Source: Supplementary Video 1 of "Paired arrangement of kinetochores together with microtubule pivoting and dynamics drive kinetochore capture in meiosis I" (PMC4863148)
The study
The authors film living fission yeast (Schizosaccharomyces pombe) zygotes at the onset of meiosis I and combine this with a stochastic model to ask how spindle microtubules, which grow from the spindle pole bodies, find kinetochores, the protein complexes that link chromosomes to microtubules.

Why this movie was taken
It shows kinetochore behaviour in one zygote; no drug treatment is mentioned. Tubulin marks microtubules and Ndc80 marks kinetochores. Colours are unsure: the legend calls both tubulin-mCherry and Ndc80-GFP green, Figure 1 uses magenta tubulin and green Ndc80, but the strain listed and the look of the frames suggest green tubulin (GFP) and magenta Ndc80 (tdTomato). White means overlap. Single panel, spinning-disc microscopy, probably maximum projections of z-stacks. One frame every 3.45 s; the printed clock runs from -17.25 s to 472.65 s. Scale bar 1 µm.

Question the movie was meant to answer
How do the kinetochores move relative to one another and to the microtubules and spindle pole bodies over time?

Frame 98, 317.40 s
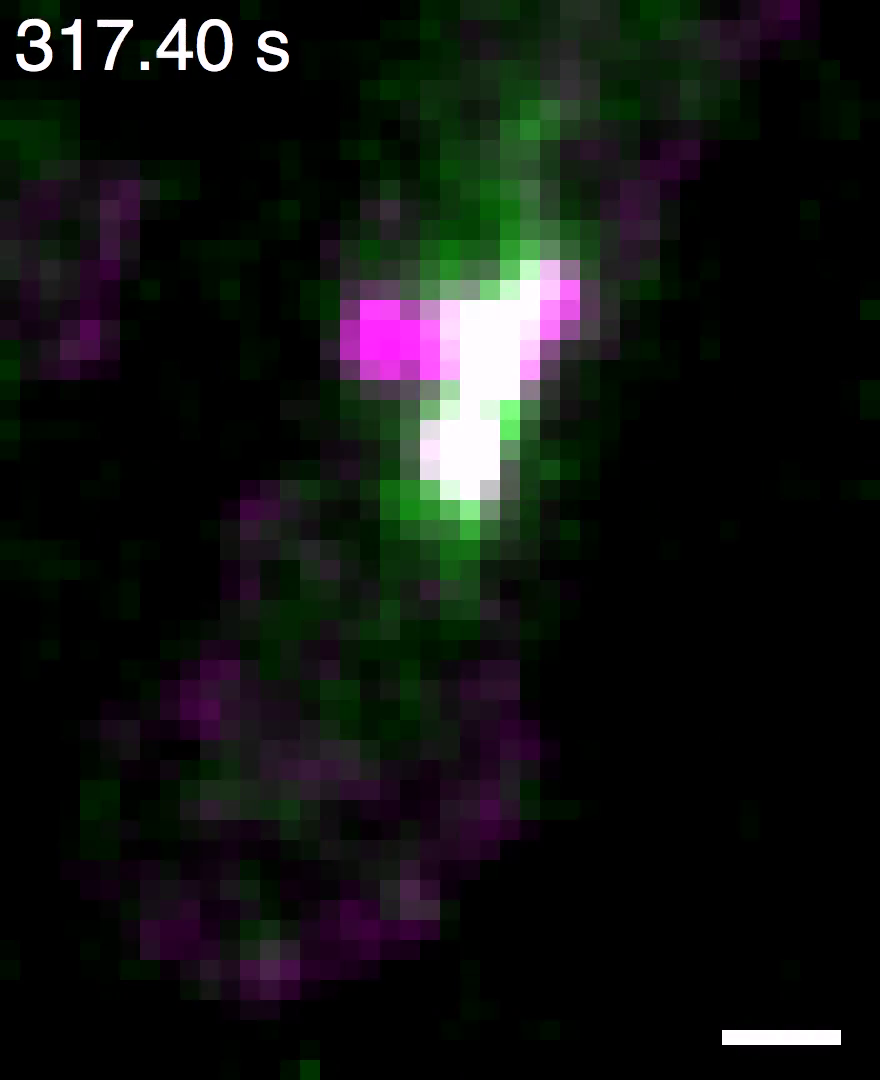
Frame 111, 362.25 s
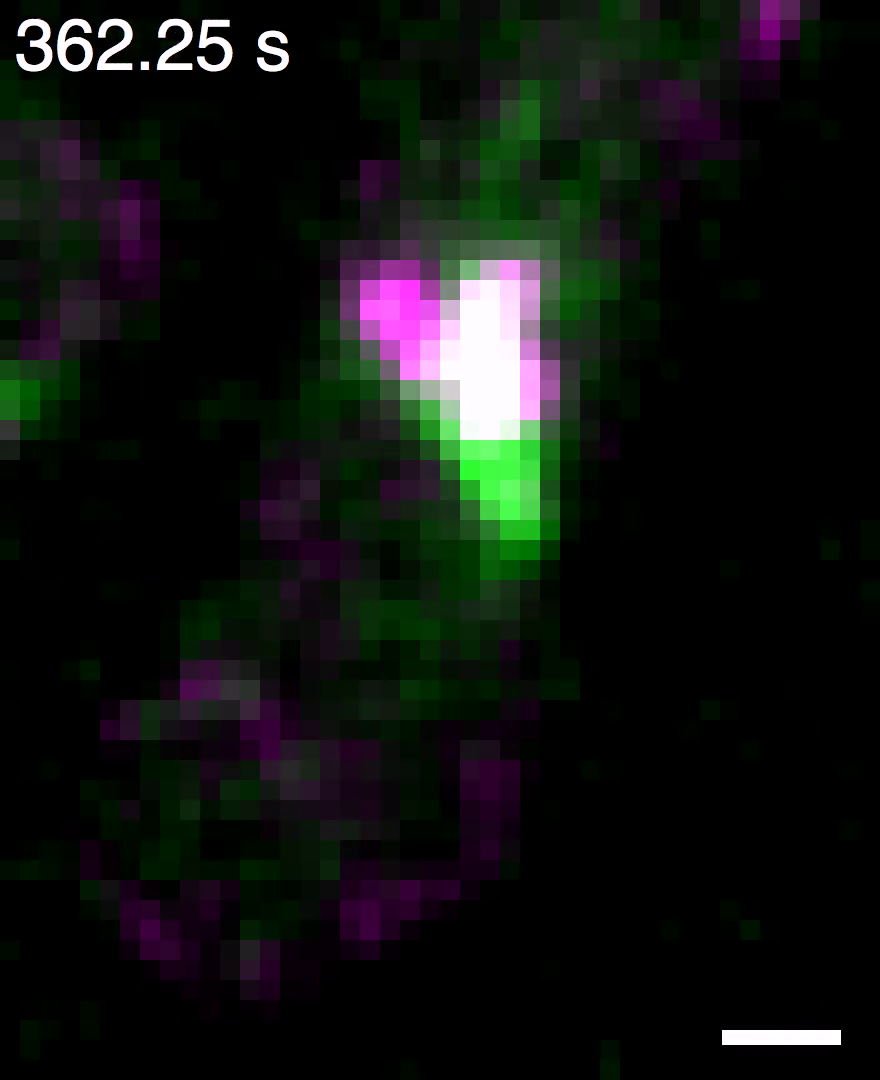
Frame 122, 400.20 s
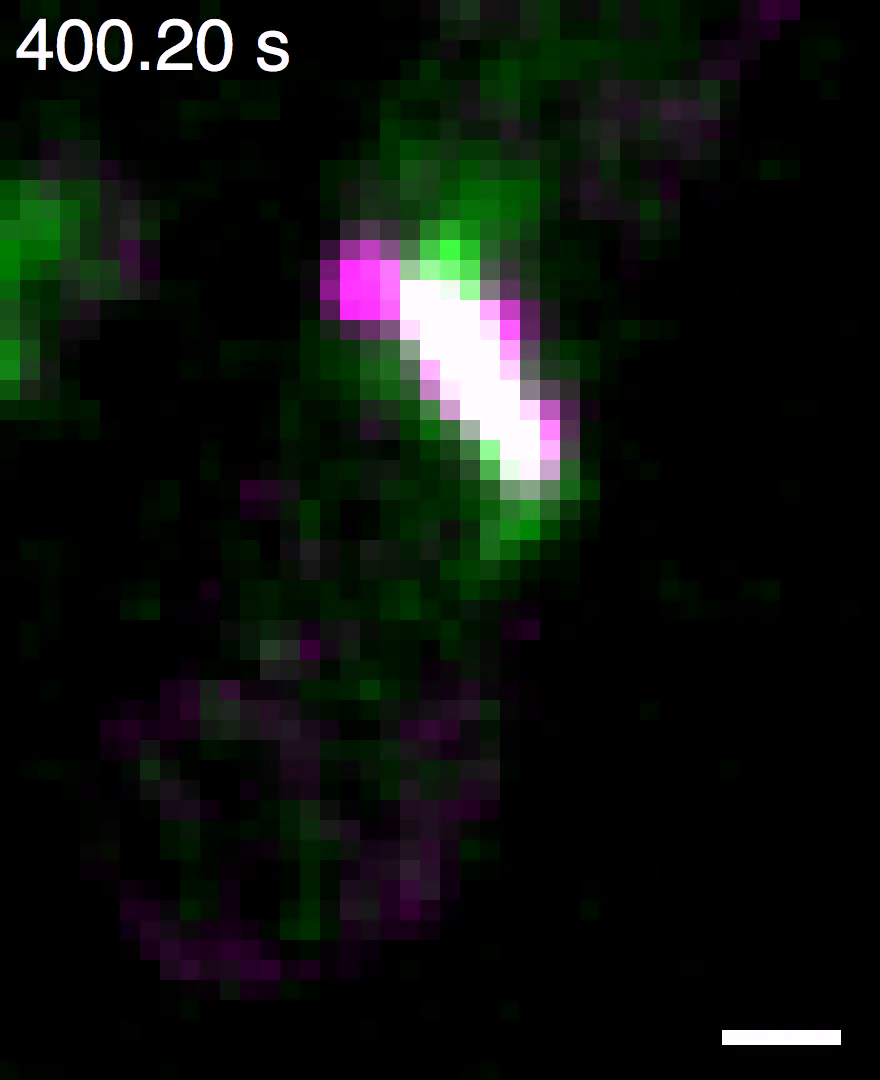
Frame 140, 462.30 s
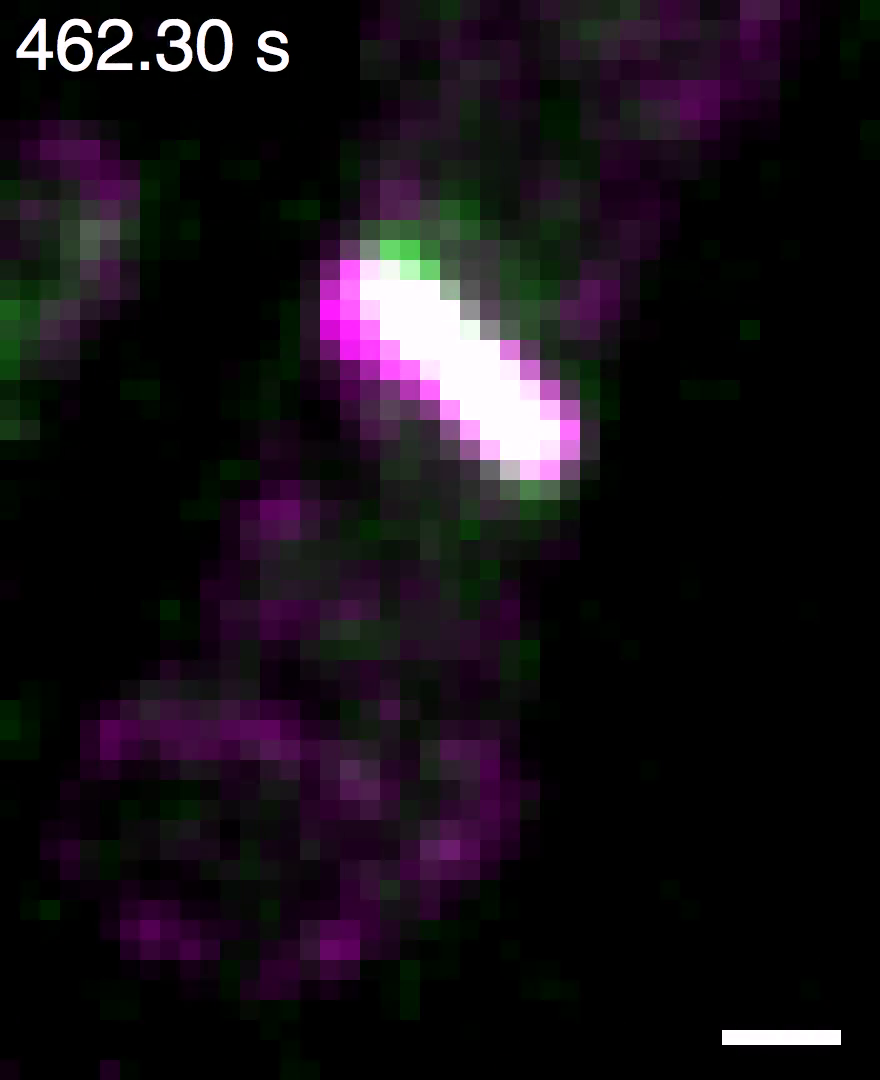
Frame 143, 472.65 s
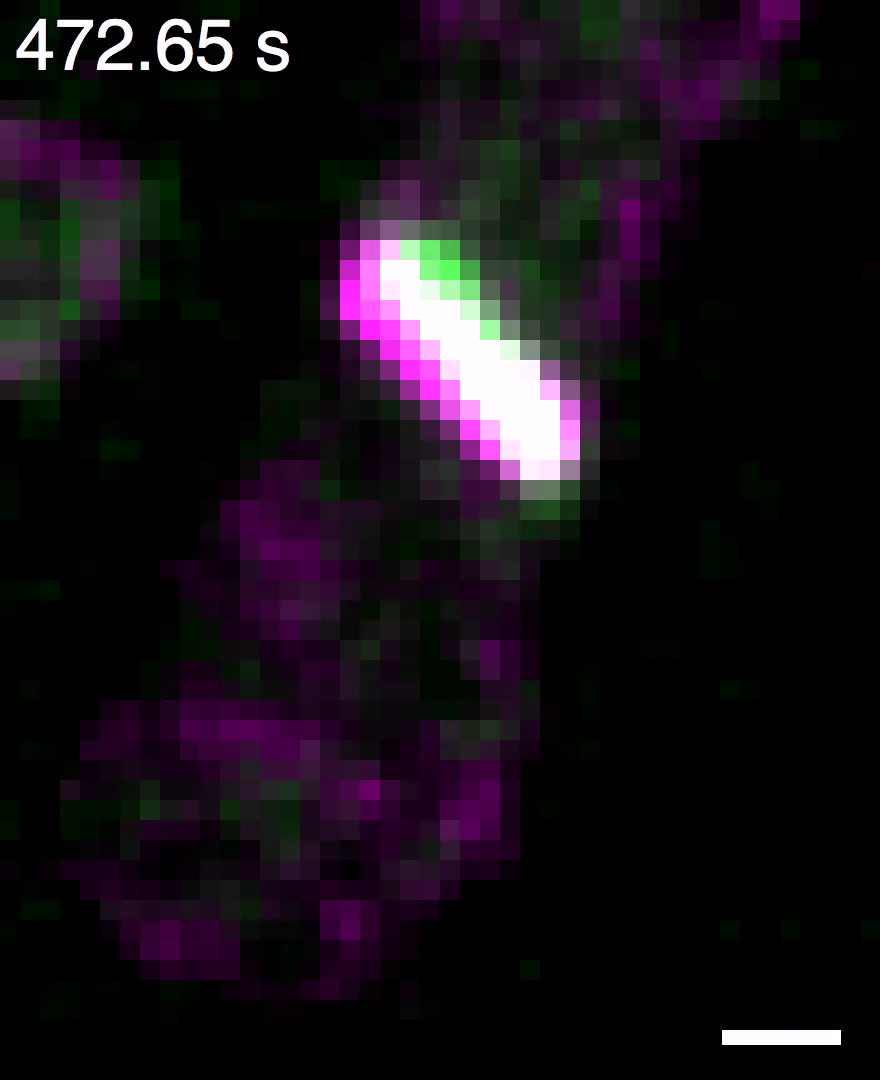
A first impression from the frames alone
The short spindle-like array rotates away from the cell axis and brings its end onto the last outlying kinetochore. Frames: at about 317-324 s the array lies roughly along the zygote's long axis. By about 455 s it has turned by roughly 55° in one overall direction and lies strongly oblique to that axis, with its near end on the last outlier. The kinetochore is not drawn in by a clear microtubule; the array arrives at it. Inference: capture may sometimes happen because the spindle swings to the kinetochore, either by chance pivoting or through an unseen microtubule or stretched chromatin link that applies torque. A search model with a stationary pole would miss this route.

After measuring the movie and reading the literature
Short meiotic spindle turns beside last outlying kinetochore
In one of one yeast cell that could be measured, the short spindle turned by about 55 degrees and one end came close to a kinetochore still sitting at its side, but whether the turn was aimed at the kinetochore or caused its capture is untested.

What is missing comes first: this is one spindle in one cell. No control without an outlier, no marked poles and no depth exist in these files, so why the spindle turned, and whether the turn captured the kinetochore, are untested.

Late in this zygote's meiosis I most kinetochores lie on a short bright array and one sits to its side. The array then turns, in 1 of 1 measurable spindle: its axis goes from about 75° at 321-328 s to 131-135° at 452-459 s, at 0.43°/s with R² 0.96. The cell does not turn, the array keeps its length, and its ends move oppositely about a nearly fixed centre. Drift, tilt and display scaling explain it poorly.

The end also does more of the travelling. Between 317-345 and 365-378 s it closed 0.33 µm of the gap and the kinetochore 0.06 µm. But then the kinetochore moved away together with the end, and the gap widened before closing again. The kinetochore ends beside the upper half, the axis stops about 26-39° short of it, and the axis turns back slightly by 473 s.

"No clear microtubule" is partly right. A faint green arm points to the kinetochore near 348-386 s; flank green is raised there at 350-375 s but not in the windows on either side. After 370 s the kinetochore's edge follows the near end (r=0.50, p=0.011, 23 steps, uncorrected), but not at 345-376 s (p=0.55), during the first approach. So a link is plausible and not shown to drive that approach.

Is the motion more than chance? Sign-flip tests give 0.013 for the picked window, 0.053 from 250 s and 0.0058 from 190 s, when the shape was still an aster. The turn is steady, which speaks against pure diffusion, yet steps do not follow the kinetochore's direction (r=0.06). I give 55% to ordinary or kinetochore-independent turning, 33% to a coupled pair through a lateral link, and the rest to a chromatin tether or projection.

Movies S2 and S3 can neither repeat nor control this: 0 of 2 informative. The source paper treats single microtubules pivoting about a fixed pole; Figs 1, 2 and 5 do not show the late turn, nor does the text read. The nearest other paper opened, PMC6533735, has directed microtubule rotation in mitosis. Ten searches of open papers returned no title or opening describing whole-spindle turning onto a kinetochore. What remains new is one example and a testable idea.

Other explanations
1. KC already linked (lateral or short kinetochore microtubule), spindle and KC moving as a coupled pair, about 33%. For: a faint green arm towards the KC at about 348-386 s (frames 107, 109, 110, 114, 118); green at the KC 91 against 60 on the same flank at 350-375 s (mean rank 0.78, 7 frames); overlap with tubulin by eye in frames 32-52. Red bleed unlikely: 7 of 7 frames of free, bright kinetochores have green at or below their surroundings. After 370 s the KC's outer edge follows the near end (r=0.50, p=0.011, n=23), not the far end (-0.35). Against: rank only 0.40, 0.47, 0.33 at 320-350, 375-420, 420-455 s; no edge coupling before 345 s (-0.20) and none significant at 345-376 s (0.25, p=0.55, n=8), the very time of the first approach; the p values are uncorrected, steps are not independent, and shared translation may contribute (edge against centre r=0.12, lag 2 0.43).
2. Chromatin tether to a homologue on the spindle, about 8% as sole torque. No DNA marker; untested.
3. Projection tilt as main source, about 4%: constant length and opposite end motion speak against it. KC depth unknown, so contact is unproved.
4. Cell drift, threshold or rescaling: excluded for the turn; the rescaling jump at frame 139 follows the merging seen in frames 134-138.

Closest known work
Nearest: PMC4863148 (source, opened): same stage and organism; single microtubules pivot about a fixed pole and capture laterally. Left as new: one example of a whole elongated array turning while an outlier remains.
PMC6533735 (opened, passages): fission yeast mitosis after cold; microtubules pivot randomly (D 4.5 deg²/s), then turn directedly into antiparallel alignment, without kinetochores near the contact. Differs: microtubules, not the formed array.
PMC5461016 (opened, passages): budding yeast; KC diffusion, microtubule pivoting and KC-derived microtubules aid capture. Differs: spindle turning not treated in passages read.
PMC4127178 (opened, passages): astral microtubule movement turns the budding yeast spindle toward the neck. Differs: not toward a kinetochore.
PMC8061696 (opened, passages): S. pombe meiosis I centromere oscillation between poles. Differs: no spindle turning in passages read.
PMC7295595 (opened, passages): S. pombe meiotic spindle assembly; mentions pivoting, no steering to a KC in passages read.
Kalinina 2013, cited by the source, was not opened.

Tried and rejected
Cell drift, threshold dependence, tilt and red rescaling as causes of the turn. Steering by KC angle: r=0.06. Persistent green arm: only at 350-375 s. Red bleed: none on free kinetochores, 7 of 7 frames. Green at KC against a mirror point: dropped, other microtubules cross the mirror. Controls in Movies S2 and S3: no comparable array. Centroid coupling (0.64) replaced by a red-only edge (0.50), because the centroid uses red minus green. The diffusion fit at 190-250 s (7.9 deg²/s, offset -41) is unreliable and not used.

